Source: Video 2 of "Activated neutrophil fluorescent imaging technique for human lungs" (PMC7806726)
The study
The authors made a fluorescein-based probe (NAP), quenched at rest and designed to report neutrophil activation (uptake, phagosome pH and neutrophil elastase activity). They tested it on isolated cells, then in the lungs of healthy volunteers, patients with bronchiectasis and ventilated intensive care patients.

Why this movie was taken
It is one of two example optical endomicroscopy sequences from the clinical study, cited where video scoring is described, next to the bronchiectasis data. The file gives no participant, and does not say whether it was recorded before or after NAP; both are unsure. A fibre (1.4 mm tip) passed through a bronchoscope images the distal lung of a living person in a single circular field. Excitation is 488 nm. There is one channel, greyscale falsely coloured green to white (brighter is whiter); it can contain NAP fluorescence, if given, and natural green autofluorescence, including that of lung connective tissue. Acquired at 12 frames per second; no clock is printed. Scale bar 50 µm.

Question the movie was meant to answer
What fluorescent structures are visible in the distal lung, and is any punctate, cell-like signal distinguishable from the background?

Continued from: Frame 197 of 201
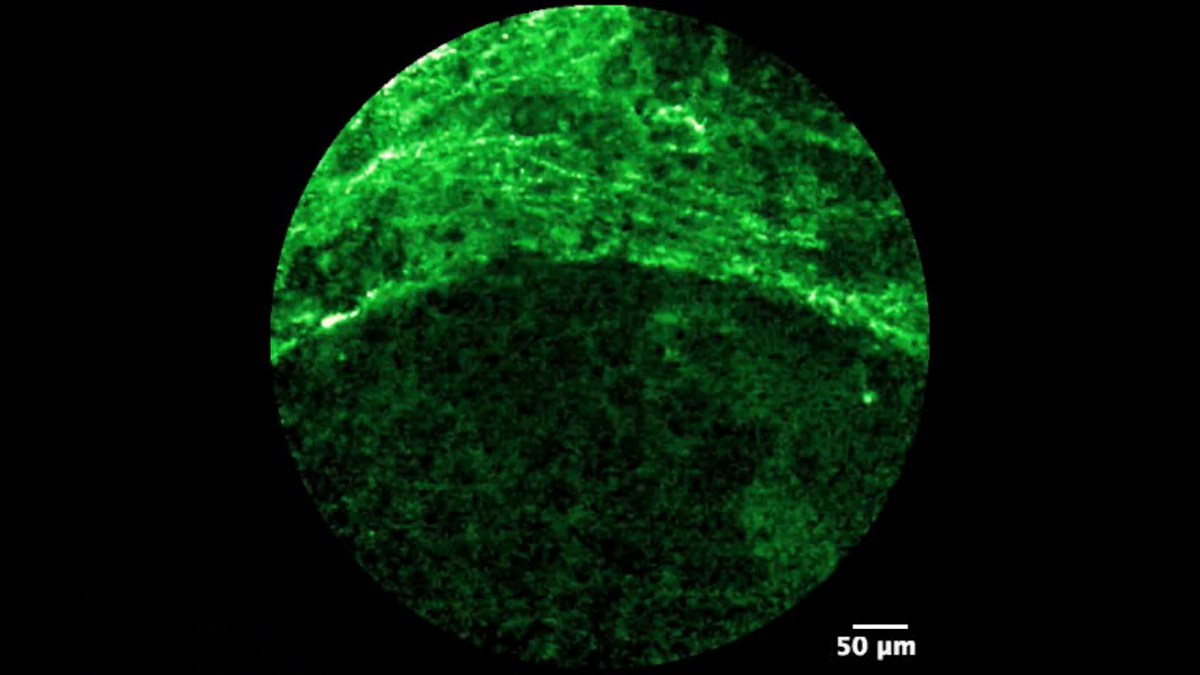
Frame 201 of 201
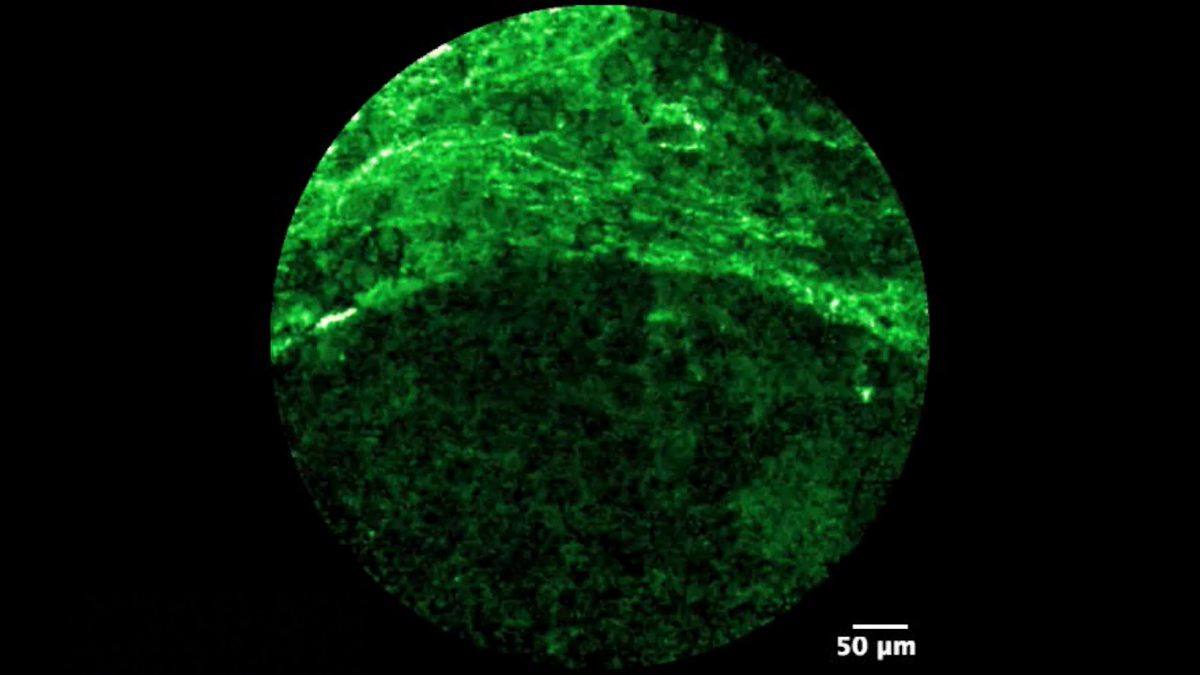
The lung sheet has almost stopped sliding, so the changes over this sixth of a second are probably mostly a small shift in depth. The dense elastin on the arched rim moves only a few micrometres, yet the curved fibre within the sheet now joins a descending strand into one continuous arc, and the bright elastin nearby gains a lower border to form a small loop.

The strongest cell candidate moves only about 5 µm, but resolves into two or three grains and then a small wedge. The thread running from it toward the rim briefly carries another grain. It now looks more like the beaded end of a fine strand, although a granular cell attached to the wall remains possible.

In this sequence, then, the recognisable fluorescence is mainly elastin-like scaffold and hazy wall or fluid. A few puncta stand out, but none can be identified as an activated neutrophil, and without knowing whether NAP was given, their absence cannot be read as lack of neutrophil activity.

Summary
The distal lung holds its airspaces open with an elastic scaffold that stretches on inflation and recoils. Elastin's natural fluorescence, usually the dominant signal in such imaging (PMC13294411), probably supplies most of the signal here, although NAP could contribute to the haze.

Each image is shown twice, so at twelve new images a second the sequence lasts about 8.3 s. From 0 to about 3.5 s, long fibres framing dark spaces drifted, paused and slid, with modest strain. Between about 3.6 and 4 s the scaffold lurched passively, at about 1 mm/s: a bundle folded and then opened into a curve, and a loop shifted and opened in section. By about 4.3 s the walls had parted around a large dark airspace, with hazy material holding rounded profiles beside it. They spread again at about 6.3 s, and far-wall fibres came into section by 6.6 s. From about 6.8 s a thick hazy sheet between airspaces dominated, slipping, gliding and nearly settling by 8.3 s.

Breathing, heartbeat, tip contact and the operator moving the fibre could all drive this motion, and changing depth mimics some of it. The movie shows apparent wall motion; it does not show gas exchange or neutrophil recruitment.

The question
The movie answers this partly. The fluorescent structures are clear: branching elastin-like fibres (frames 1 and 89), airspace borders (frame 119) and hazy wall or fluid with rounded profiles (frames 119, 165 and 201).

Puncta stand out from the background, but none is convincingly a cell. The sharpest persistent spot stays fixed while the tissue moves (frames 1, 89, 119 and 165), so it probably lies on the optical fibre. Others sit on strands (frame 165). The best candidates, at frame 155 and frames 183–201, are neutrophil-sized, but the first loses its identity and the second seems to hang from a thread, like a beaded fibre end. In earlier work this kind of imaging could not identify intra-alveolar cells definitively (PMC13294411). Without knowing NAP status, the movie says nothing firm about neutrophil activation.

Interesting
An elastic bundle shows a sharp elbow in one image at about 3.7 s, and a bundle resembling it is smoothly curved in the next. It may buckle when slack, then recover under tension. Confidence is low to moderate, because depth and fast motion can distort bends and the bundle moved nearly 200 µm between these images. Faster three-dimensional imaging of ventilated ex vivo lung, with controlled tip force, would test this.

Rounded profiles fill the haze from about 4.3 s, from roughly 15 µm to over 100 µm wide, many filled nearly as brightly as the haze and edged by a dark ring. The largest are probably bubbles or droplets in fluid; smaller ones could be macrophages, and the embedded oval at 7–8.3 s a vessel. Confidence is low to moderate. Macrophage labelling, a vascular dye and fluid sampling would separate these, with paired imaging before and after NAP showing any probe contribution.

Opposing borders move apart at about 3.8–4.9 and 6.3 s, so neighbouring walls may strain unequally. Confidence is high for the apparent separation but low for the cause. Recording airway pressure, ECG, fibre movement and tip force, with breath holds and depth stacks, would distinguish inflation, heartbeat, handling, compression and sectioning.

